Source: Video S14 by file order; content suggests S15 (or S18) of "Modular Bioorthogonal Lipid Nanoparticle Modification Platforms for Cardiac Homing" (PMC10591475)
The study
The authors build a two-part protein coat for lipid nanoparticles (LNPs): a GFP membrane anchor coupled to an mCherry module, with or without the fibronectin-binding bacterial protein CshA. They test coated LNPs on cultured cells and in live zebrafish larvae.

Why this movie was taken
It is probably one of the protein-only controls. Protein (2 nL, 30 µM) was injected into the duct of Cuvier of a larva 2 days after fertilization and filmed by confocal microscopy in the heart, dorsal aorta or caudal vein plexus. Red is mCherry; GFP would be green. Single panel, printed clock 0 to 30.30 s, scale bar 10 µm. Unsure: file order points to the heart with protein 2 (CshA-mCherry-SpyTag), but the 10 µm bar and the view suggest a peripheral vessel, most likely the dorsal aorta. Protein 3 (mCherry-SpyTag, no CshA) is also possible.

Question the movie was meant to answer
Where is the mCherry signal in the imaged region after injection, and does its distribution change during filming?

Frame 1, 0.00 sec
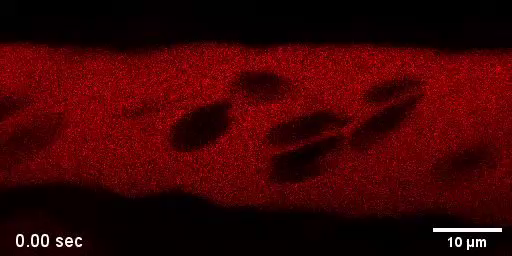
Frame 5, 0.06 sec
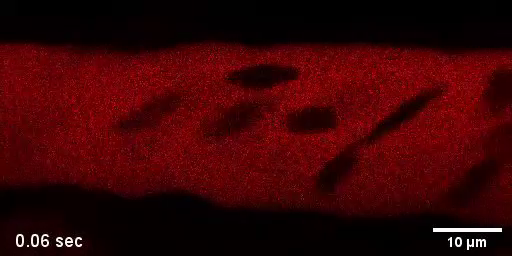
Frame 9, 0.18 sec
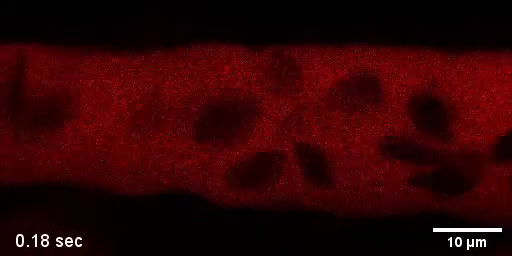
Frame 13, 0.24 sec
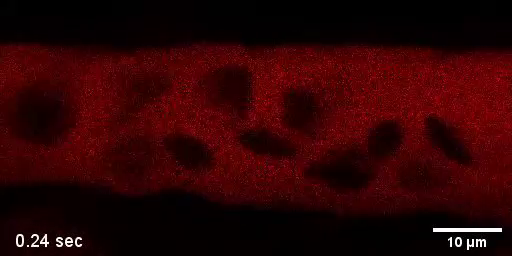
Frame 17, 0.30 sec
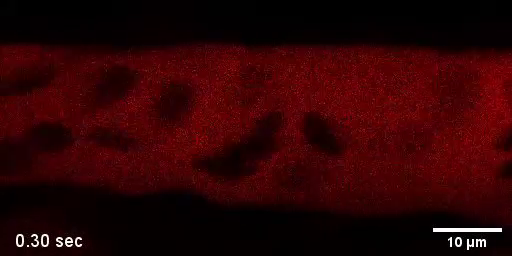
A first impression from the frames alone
Plasma mCherry dims and recovers by about a fifth with every heartbeat, so the free tracer acts as an optical flow meter. The notes measured a swing of about 20% at 3.03 per second. The dimmest point comes at the end of each slow phase and recovery starts at the upstream end. The sheets agree: slow-phase views such as 0.18, 0.30, 9.54 and 30.30 s look dimmer than views with slanted, fast cells such as 4.32, 10.62 and 15.60 s. Protein concentration cannot fall and recover that much within 0.33 s. The likely cause is light exposure: slowly moving plasma stays under the laser for several scans and is then replaced (inference). The loss builds up within a few scans, so reversible mCherry dark states may contribute as well as permanent bleaching. If so, plasma velocity could be read from the tracer alone, without tracking cells, and single-view mCherry comparisons between vessels or proteins would be biased by flow speed.

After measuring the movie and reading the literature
Microscope laser probably dims slow plasma each heartbeat
In a fish larva's main artery the red protein in the blood dimmed by about a fifth in all 87 heartbeats measured, as flow slowed, and recovered when fast flow returned; the likely but untested cause is that slow plasma stays longer under the scanning laser before fresh plasma replaces it.

Two decisive tests, changing laser power and pausing the laser, cannot be run on these files. A third, whether slower beats dim more, was run and failed. The cause below is therefore inferred, and the flow-meter claim is dropped.

The dimming itself is seen. In this 30 s movie of one larval artery, plasma between the cells swings by more than a tenth in 87 of 87 measured beats, on average 23%, at 3.02 Hz. It fades while cells move slowly and recovers within about 0.1 s as flow speeds up. Static fluorescence and the scale bar do not swing, and the share of the lumen filled by cells does not follow the beat. The other aorta movie opened, si_018, shows the same, more weakly: 87 of 96 beats exceed a tenth.

Light exposure is the best explanation, about 82%. If the laser removes signal, plasma should be brightest before scanning has acted on it. It is: no later frame of 486 reaches the first frame, in either aorta movie. In the main movie the excess over later bright frames grows along the flow from 9% to 23%, a slope reached by none of 486 later frames. In si_018 the slope has the same sign but 13 of 486 frames exceed it. Two vein plexus movies lose 12-13% within 0.18 s of the start; one low-zoom heart movie does not show a start-up excess, although motion complicates it. The beat swing is also larger downstream in both aorta movies, by 1.30 and 1.72 times.

Several measurements do not fit simple bleaching. The swing is already 15-22% near the upstream edge, where plasma has been in view for at most 37 ms, and in the main movie an exponential residence model predicts held-out beats no better than a uniform waveform (R2 0.379 against 0.389). The downstream delay is clear in the main movie (10 ms) but includes zero in si_018. A near-wall excess did not survive its null. A dim static blob in si_018 also faded early. Exposure outside the view, a fast mCherry dark state, or some focal motion may contribute.

The paper's passages, Figure 6, Figure S27 and captions do not report the effect. The files 14 and 15 appear swapped, so this is the aorta. Photobleaching anemometry already uses the principle in microchannels. What remains is a likely in vivo case and a caution: in these aorta movies single-frame mCherry brightness depends on beat phase and time since scanning began.

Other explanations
Focal-plane or wall motion: 8%. Against: static tissue flat, and it does not predict the start-up excess. For: width is nominally widest in the dimmest bin, and some uniform component, including the large swing at the upstream edge, could come from it. Much of the swing in the heart movie is probably motion and thickness.
More cells or out-of-focus cells in slow phase: 3%. Hole fraction flat, r -0.15.
Detector, laser or display change: 2%. Static region and scale bar do not follow the beat; static region does not drop in the first frames (19.6, 20.3, 20.1). The falling blob in si_018 is a weak point for a start-up laser drift.
Real concentration change per beat: 1%; does not predict start-up decay.
Optical effect of instantaneous speed within one scan: 4%; fits the rapid upstream swing but not the downstream growth.
Within the main explanation, a substantial share of reversible dark state: about 30%; saturating fit only slightly better, reversibility not testable.

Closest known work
Nearest: PMC8708141 (opened), laser-induced fluorescence photobleaching anemometry: faster flow means less bleaching and brighter dye, used as a velocity meter since 2005. Same principle; differs in microchannel, dye and one fixed laser spot. What is left as new is only the occurrence in beating plasma in an animal during ordinary imaging, in 2 aorta movies.
PMC13034455 (opened): mCherry dark states (micro- to milliseconds) and bleaching (tens of ms and longer) at 1-10 kW/cm2; no flow.
PMC1955438 (opened): beat-locked blood cell velocity in zebrafish dorsal aorta by confocal line scan, about 2.5 mm/s at 48 h; cells, not tracer brightness.
PMC9191662 (opened in part): pulsatile flow in mouse brain vessels; no tracer dimming in the passages read.
Not opened: PMC10362154 (photobleaching recovery with shear flow), PMC9022085, PMC6610068 (line-scan velocity). Searches showed no report of beat-locked plasma dimming; only open papers by title and abstract were reachable.

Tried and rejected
Beat-to-beat relation of trough depth to speed: none useful. Frame-1 left/right ratio: z only 1.5-1.8; replaced by a pixel-referenced slope with later frames as null, strong in the main movie and weak in si_018. Near-wall excess: withdrawn after the same null. Cross-correlation in fast phase: cells leave between kept frames, so scan tilt was used. Raw mean gradient not used because tilt in depth also shapes it.

